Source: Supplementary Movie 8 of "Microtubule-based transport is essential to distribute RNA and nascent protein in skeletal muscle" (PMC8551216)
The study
The authors map where RNAs lie in mouse muscle fibres, and film single RNA particles in live C2C12 myotubes (mouse muscle cells differentiated in culture) to see how they behave.

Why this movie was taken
It shows close-ups from the live-cell imaging of a reporter RNA, the Kdm5b coding sequence with 45 MS2 hairpins in its 3' UTR. MS2 coat protein fused to HaloTag binds the hairpins and is stained with the JF646 dye. Display contrast appears inverted, so labelled RNA particles should look dark on a light background. No drug treatment is stated for these cells. Widefield fluorescence, 100x objective; the fast movies were captured continuously for 30 s to 2 min with 100-500 ms exposures. The file holds two zoomed regions, apparently shown one after the other, so the printed clock (probably min:s) may restart. Scale bar 0.5 µm; the black bar at top right is probably this.

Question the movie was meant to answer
How do individual labelled RNA particles behave over time, including in relation to neighbouring particles?

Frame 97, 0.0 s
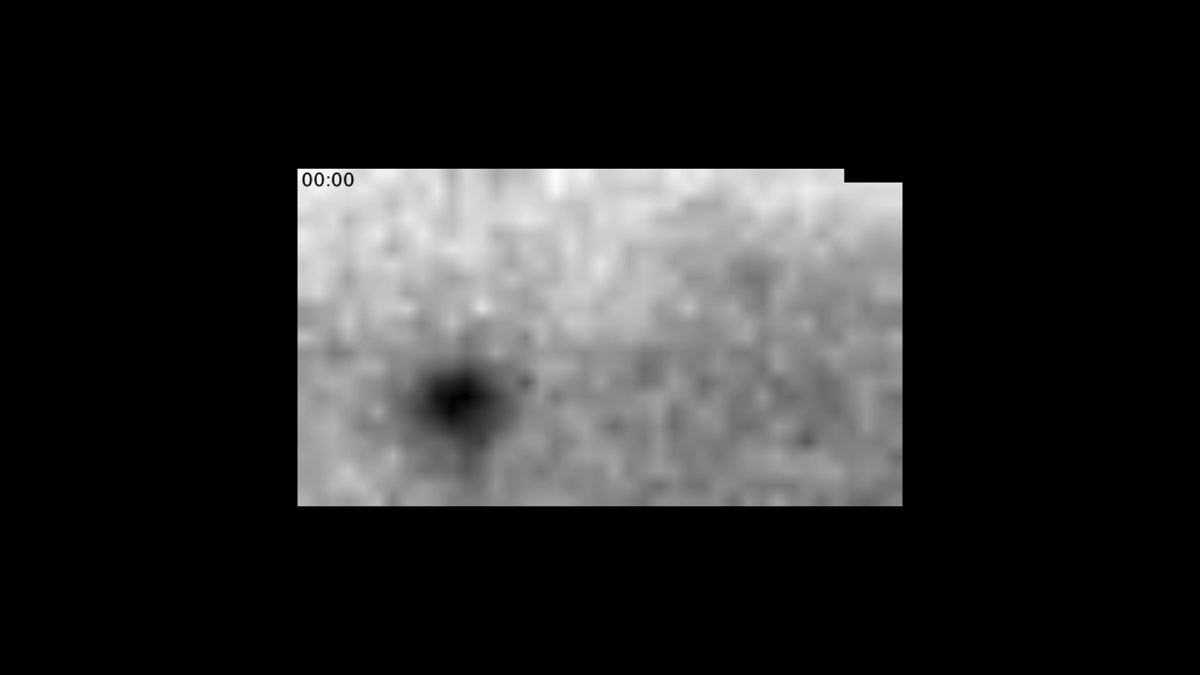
A C2C12 myotube is carrying a reporter mRNA, the Kdm5b coding sequence with 45 MS2 hairpins in its 3' UTR. MS2 coat protein binds the hairpins as dimers, so one transcript can gather dozens of JF646-stained HaloTags and stand out from the diffuse, unbound coat protein. In cells generally, an mRNA travels as a ribonucleoprotein particle (RNP), often with ribosomes attached. It diffuses through crowded cytoplasm, becomes tethered, or rides motors along microtubules. In a syncytium as long as a muscle fibre, diffusion alone would spread such large particles slowly, so the way they move matters. The movie tests this particle by particle, and asks whether neighbours meet, stay together or pass independently.

At the start, one RNP dominates this few-micrometre patch as a compact, intense spot. It is about as wide as, or a little wider than, the blur expected of a point source, so it could hold one RNA or several; brightness alone cannot decide. A much weaker concentration toward the opposite upper side may be a second particle, dimmer or out of focus, but it barely exceeds the background. The haze is denser around and beside the bright RNP, probably free coat protein in thicker cytoplasm. Motion cannot be judged from a single frame.

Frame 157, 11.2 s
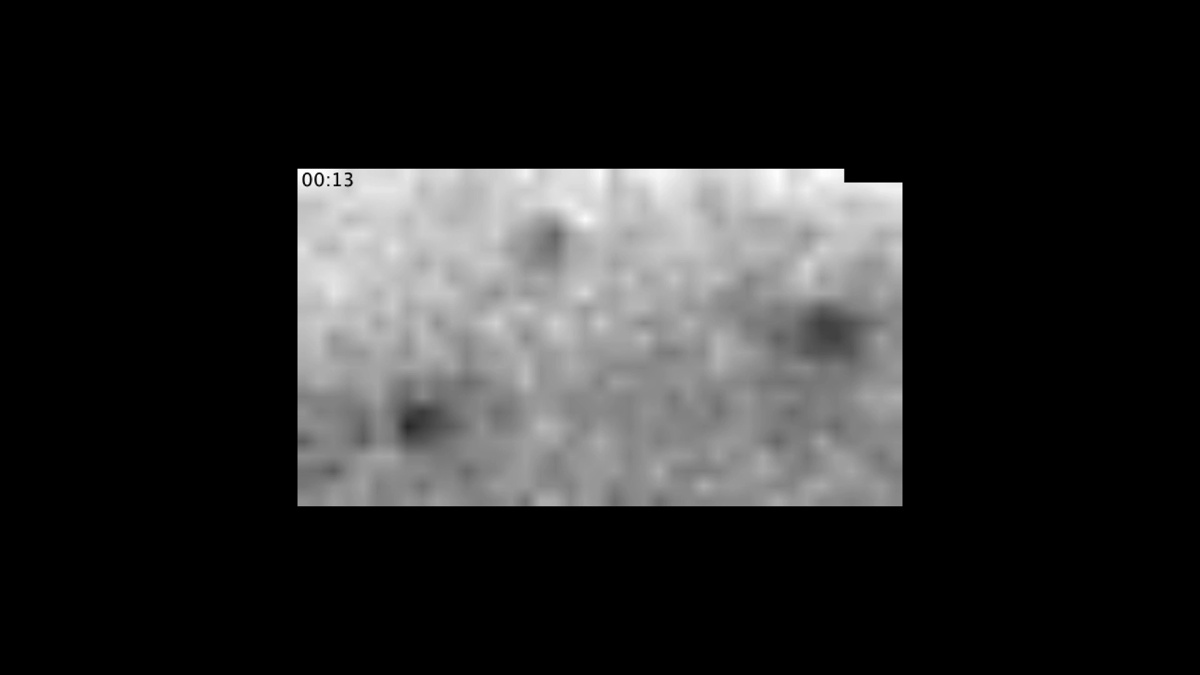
The single intense spot comes apart into two RNPs, and one of them is carried off, so the spot held more than one RNA. For the first 5 s on the clock its units stretch up to about 0.6 µm apart and fall back into overlap, as if loosely tethered or sharing a pocket. From about 6 s they part for good, and both products are dimmer than the original spot, as expected when one signal is divided.

The leaving RNP can be followed without a break. It covers nearly 3 µm in about 3 s, always in the same direction, at close to 1 µm/s, then stops abruptly at 9 s and creeps only a few tenths of a micrometre afterwards. A one-way run at this speed, with a sudden halt, fits a motor on a microtubule far better than diffusion, although no track or motor is labelled. The RNP left behind wobbles within a few tenths of a micrometre, as if tethered or caged.

A dimmer third RNP enters from the upper edge within the first second and wanders back and forth, more like diffusion. It joins neither product.

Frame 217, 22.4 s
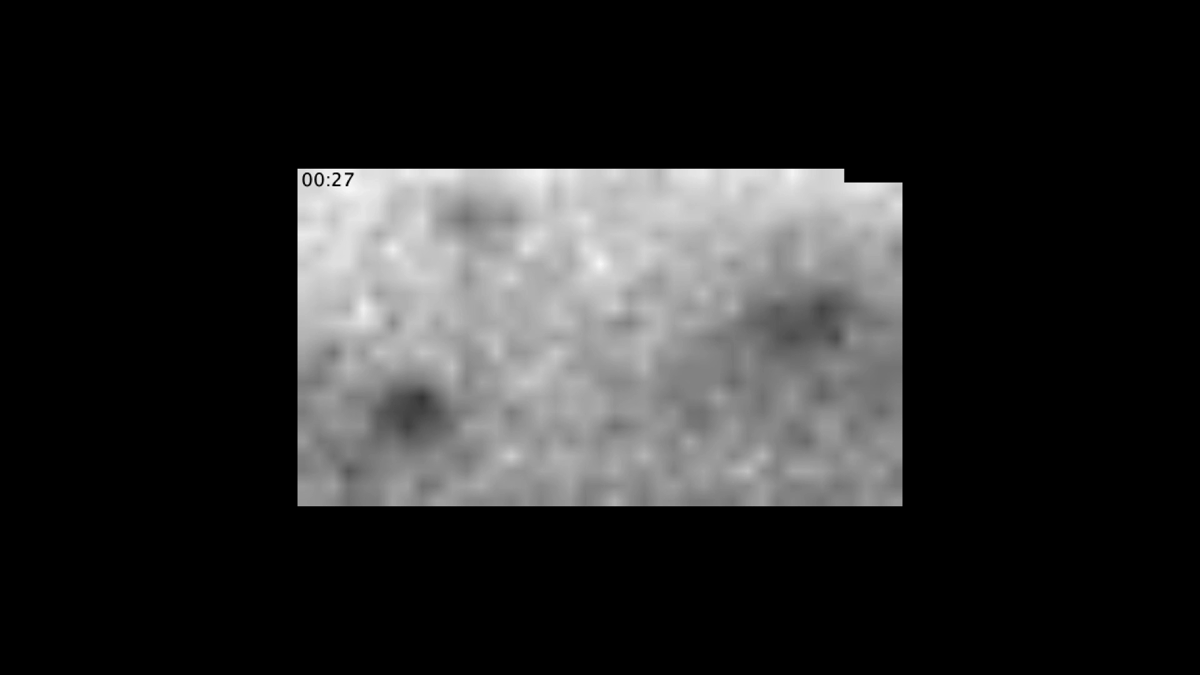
One of the two bright RNPs, the one farther from the dim particle, now appears to hold at least two RNA-bearing units that stay close without being rigidly joined. It begins as a spot with a faint shoulder, broadens by 20 s on the clock and shows two unequal lobes about 0.6 µm apart at 22 and 24 s. By 27 s it has blurred back into one elongated patch. That spacing exceeds the optical blur, so this is probably a pair sharing a tether or cytoplasmic pocket. A passing neighbour drifting into focus could look the same, and the renewed overlap does not prove binding.

The other bright RNP jiggles within a few tenths of a micrometre, as expected for caging among organelles and cytoskeleton or for attachment. The dim RNP lingers, shifts about 0.6 µm between 20 and 22 s, then lingers again, which fits a diffusive hop. No particle makes a sustained run, so whatever caused the earlier rapid displacement did not continue.

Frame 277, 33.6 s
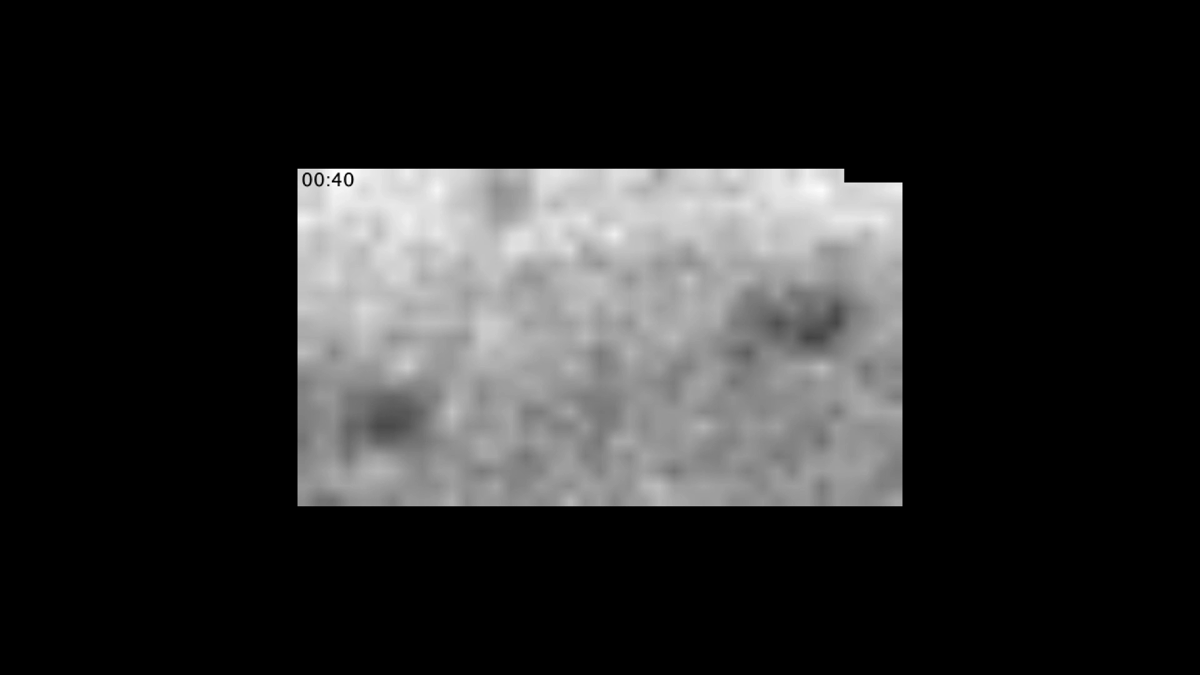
The two RNA-bearing units of the far RNP have now repeatedly come together and drawn apart, which makes a lasting association likelier and a passing neighbour less likely. They overlap in one compact patch at 29 s on the clock, show two lobes just over 0.5 µm apart at 33 s, overlap again, part once more to about 0.4 µm at 39 s, and end as an elongated patch at 40 s. A flexible tether or a shared pocket between organelles would let them move this way. Chance confinement of unbound RNPs is still possible.

The other bright RNP still jiggles within about 0.4 µm, and its displacement stops growing after a few seconds, so its caging or attachment has held. The dim RNP retreats about 0.4 µm to the edge by 29 s, then works back, ending about 0.6 µm farther along by 40 s. Its irregular steps suggest diffusion of roughly 0.01 µm²/s, slow compared with freely diffusing mRNPs in other cells, so it too is probably hindered. It meets neither bright RNP.

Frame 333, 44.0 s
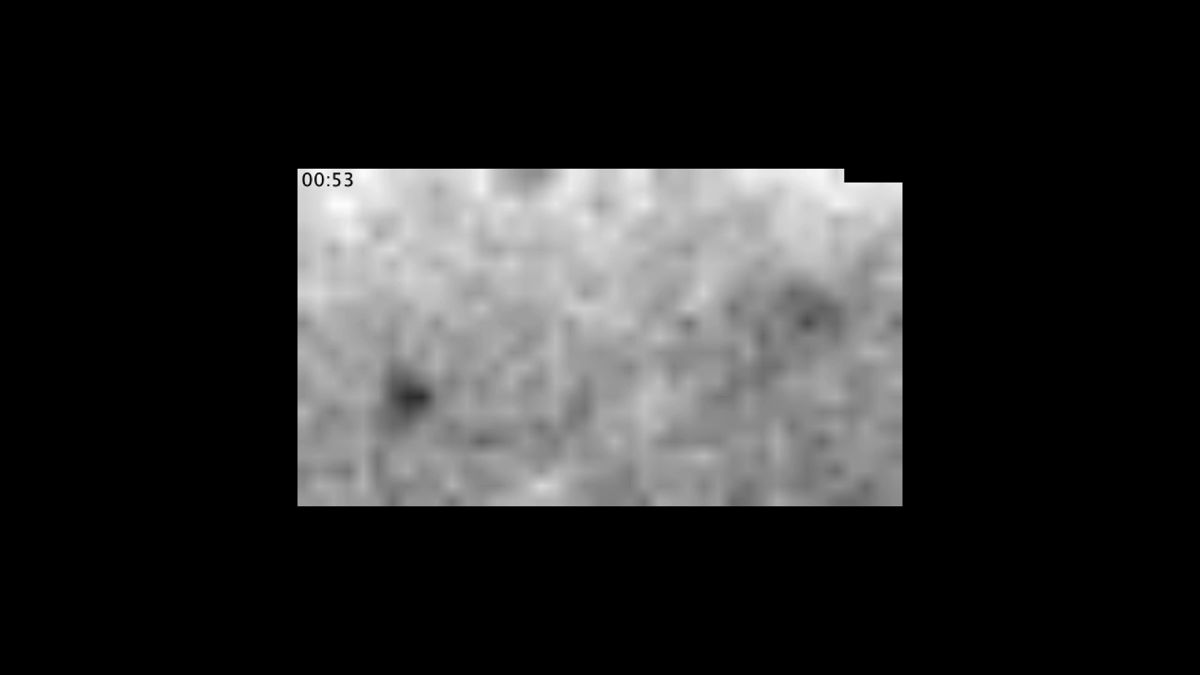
The far RNP pair stays together and in place, flickering from moment to moment rather than steadily losing its RNA. The two units keep stretching and regrouping, with lobes about 0.4-0.6 µm apart at several times from 42 to 52 s on the clock, which extends their association to about 30 s. At 48-49 s the pair is among the strongest it has been in this interval. It dims by roughly a quarter after 50 s, but unevenly: it is strong and two-lobed again at 52 s, then weak at 53 s. Such ups and downs suit units bobbing in depth, plus exposure-to-exposure noise. They do not suit RNA decay or loss of coat protein, which would not reverse.

The other bright RNP also flickers, faint in single exposures at 47 and 49 s and back at once. It stays within about 0.3 µm and keeps its average signal, so bleaching has not dimmed this field noticeably. The dim RNP wanders along the edge, partly cut off, and joins neither neighbour.

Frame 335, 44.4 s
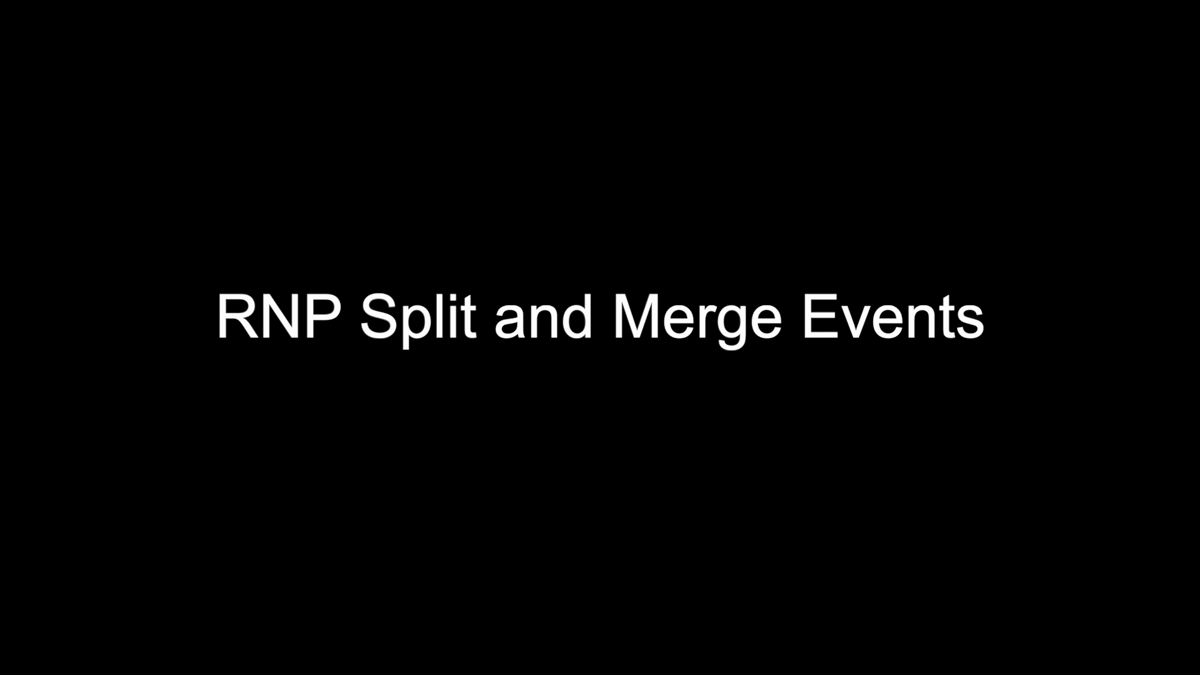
The far RNP pair still holds labelled RNA in the last view before the title card, as a compact spot with a weaker shoulder roughly 0.4 µm away. The small rise from the view just before is no larger than the usual flicker, so it means the RNP is still there and not that anything was gained. The shoulder suggests that both units may remain, though it is too faint to be sure. The other bright RNP has not moved appreciably, so it is still confined, while the dim one is barely visible at the edge.

The film then cuts to a card announcing RNP split and merge events, so nothing more can be followed in this patch. That title is the authors' reading of the next clip. Convincing merging would need two RNPs to meet and then stay or move together, with their signals roughly adding, because brief overlap can arise from blur alone.

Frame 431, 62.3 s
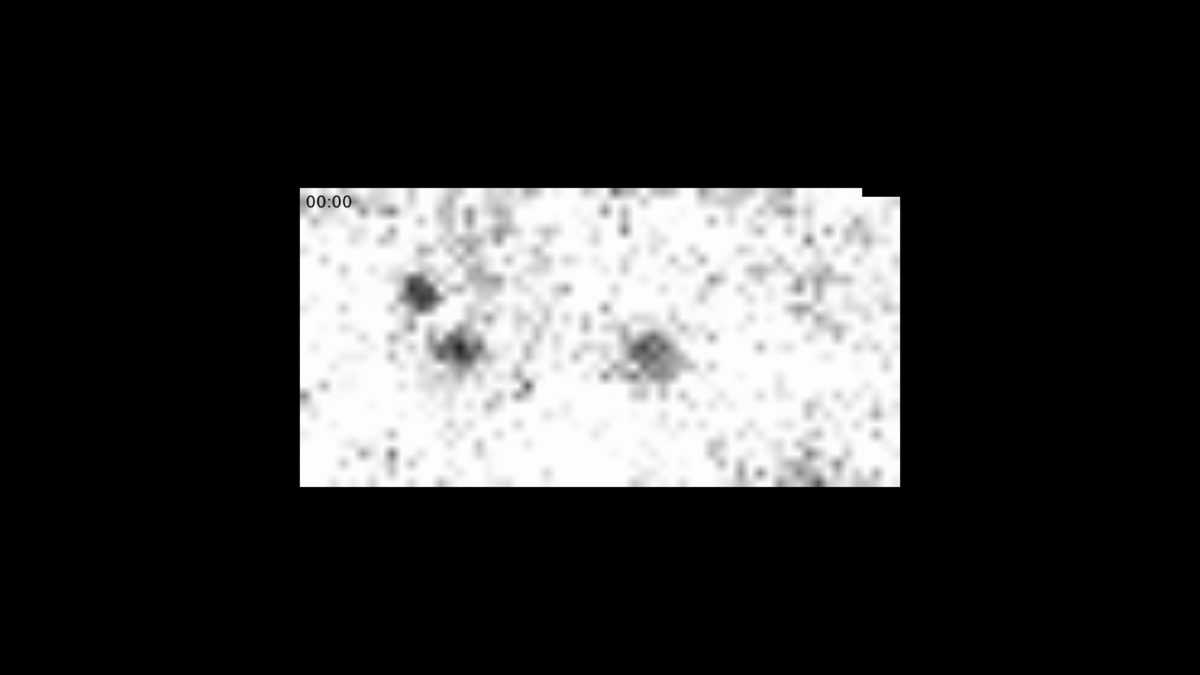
A new patch of myotube cytoplasm, with its clock back at zero, holds three separate reporter RNPs, so nothing here continues the earlier tracks. Two lie close together, about 0.9 µm apart centre to centre. That is well beyond the optical blur, so they are resolved neighbours, but nothing yet shows a physical link between them. The third sits roughly 2.5 µm from the nearer of the two.

The RNPs also differ in form. The outermost of the close pair is compact, near what a point source would give. Its neighbour is somewhat broader, and the isolated RNP is broader still and uneven, about 0.7 µm across. The isolated one may therefore hold two or more RNA-bearing units not quite resolved, which makes it a candidate for splitting, though motion during the exposure or slight defocus would also widen it. Weak signal elsewhere, including at the lower edge, is probably unbound coat protein or out-of-focus RNPs. Motion, splitting and merging cannot be judged from this first view.

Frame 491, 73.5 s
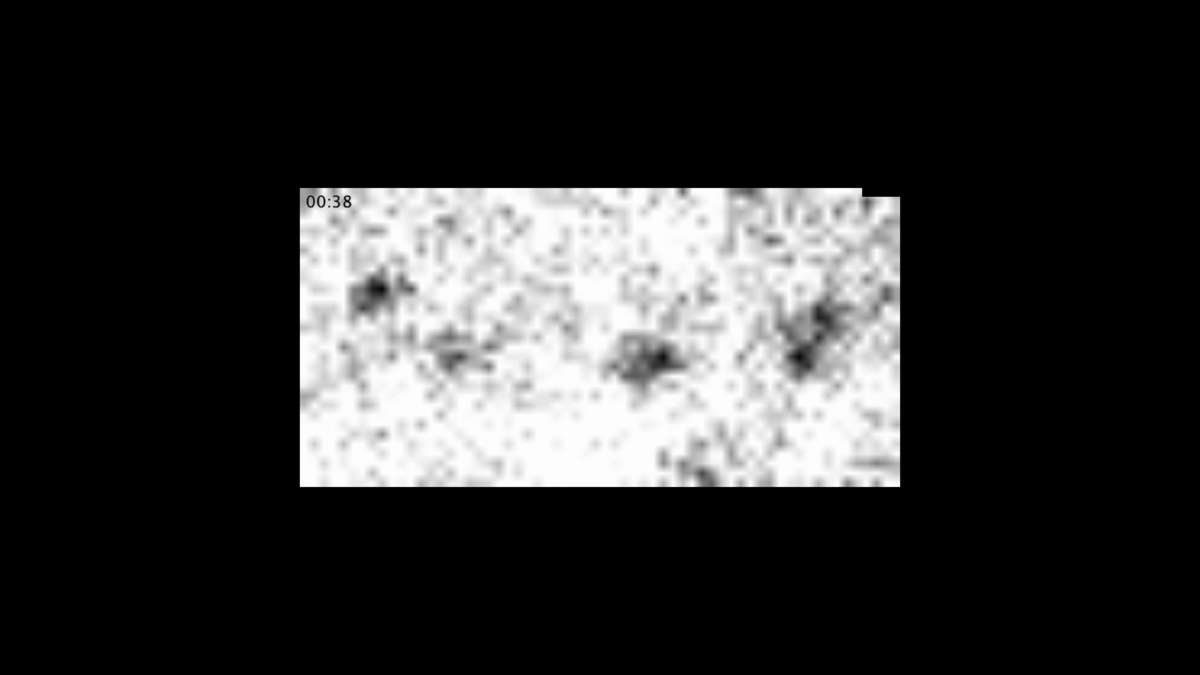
One RNP makes the round of its neighbours: it leaves the inner member of the close pair, joins the broad RNP, then leaves it on the far side. At 3 s on the clock the inner RNP swells, and by 4 s a separate traveller lies about 1 µm away, a step of over 1 µm/s. This looks like a split, but the RNP left behind is no dimmer than at about 1 s, so the traveller may instead have risen into focus beside it. The traveller pauses, then reaches the broad RNP at about 10 s.

The two share one spot until about 18 s with nearly double the broad RNP's own signal, as expected if both contribute. From 19 s the traveller moves on at about 0.3 µm/s, slows and parks about 2 µm beyond by 31 s. The broad RNP returns to its earlier signal, so the contact was temporary with no large net exchange. The consistent direction suggests motor transport, though passage at another depth would also add signals.

The outer RNP of the pair drifts 0.6 µm away by 13 s and stays there. At 38 s a new RNP, seen at the field's edge just before, has come within about 0.5 µm of the parked traveller.

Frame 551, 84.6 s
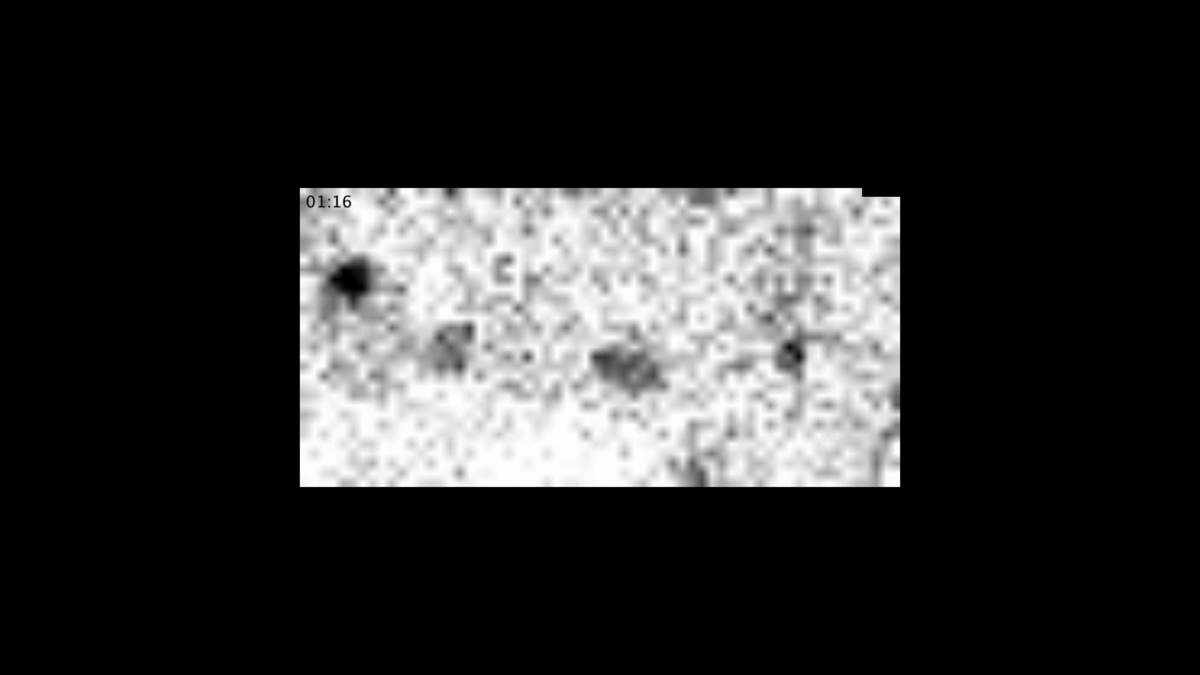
A fast RNP crosses the field and joins the outer RNP, the clearest merging so far. It is the patch that lay beside the parked traveller at 38 s on the clock. It passes on without stopping, runs more than 5 µm in one direction in about 4 s, roughly 1.4 µm/s, smears within a single exposure at 41 s, and arrives about 0.6 µm from the outer RNP at 42 s. By 44 s the two form one compact spot. Its signal is about double the outer RNP's own, close to the sum of the two, and stays at least half as high again through 76 s, while the spot shifts about 0.3 µm as a single body. Lasting added signal and joint movement favour real association over chance overlap, though shared confinement below the optical limit cannot be excluded. The speed and straight path suit a microtubule motor that releases its cargo or stalls here.

The other RNPs stay confined. The parked traveller keeps its signal after the fast RNP passes, so it gained no unit. The inner RNP holds its place, now about 1.6 µm from the merged one, and the broad RNP drifts 0.2-0.3 µm and stays diffuse. The lower-edge signal keeps recurring in one area, so it is probably another confined RNP.

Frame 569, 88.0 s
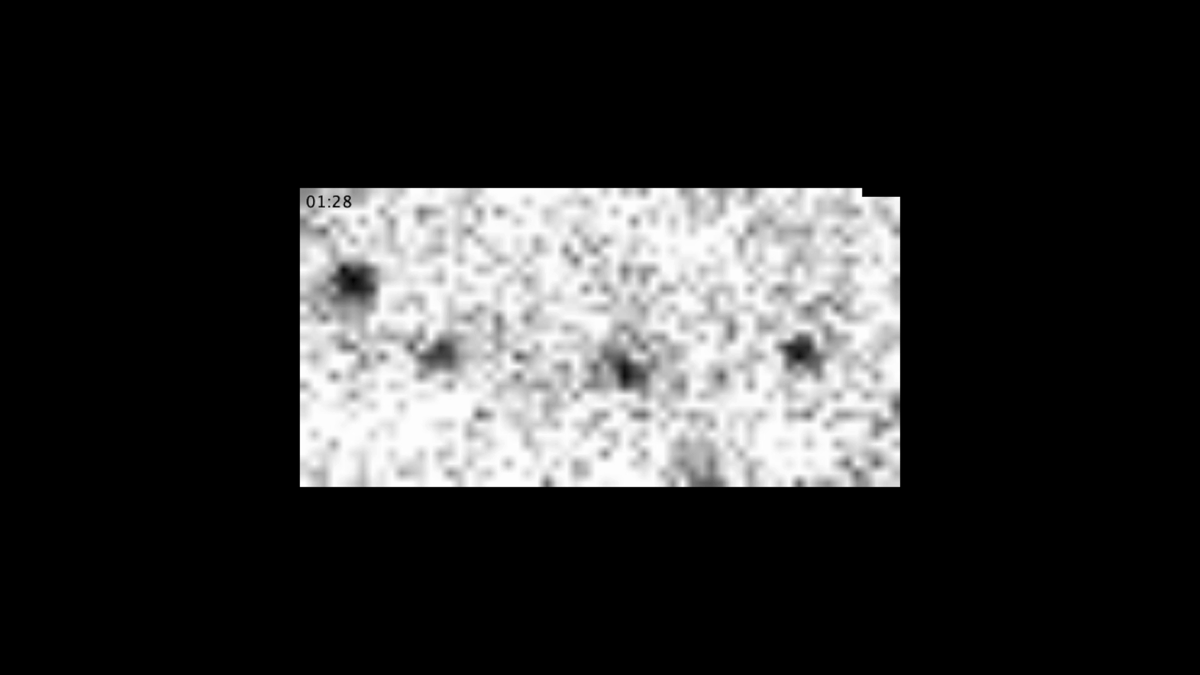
The merged outer RNP holds together to the end: from 76 to 88 s on the clock it remains one intense, compact spot, barely moves and keeps its raised signal, so the two RNPs have stayed joined for about 44 s. That is much longer than the traveller's stay of some 9 s on the broad RNP, so contacts here can be either lasting or transient.

The parked traveller stays within about 0.2 µm, still anchored or caged. A faint second patch shows beside it at 79-80 s and is gone from 83 s. It is too weak and brief to show two RNA-bearing units; a passing RNP, local haze or noise would do. The traveller's signal dips and then strengthens by 88 s, as expected from small depth movements.

The broad RNP also stays put, alternating between a diffuse patch and a tighter core. The dim inner RNP fades around 80-84 s and returns in place by 88 s, which argues against RNA decay. No RNP makes a run in this last interval, and no separate neighbours meet.

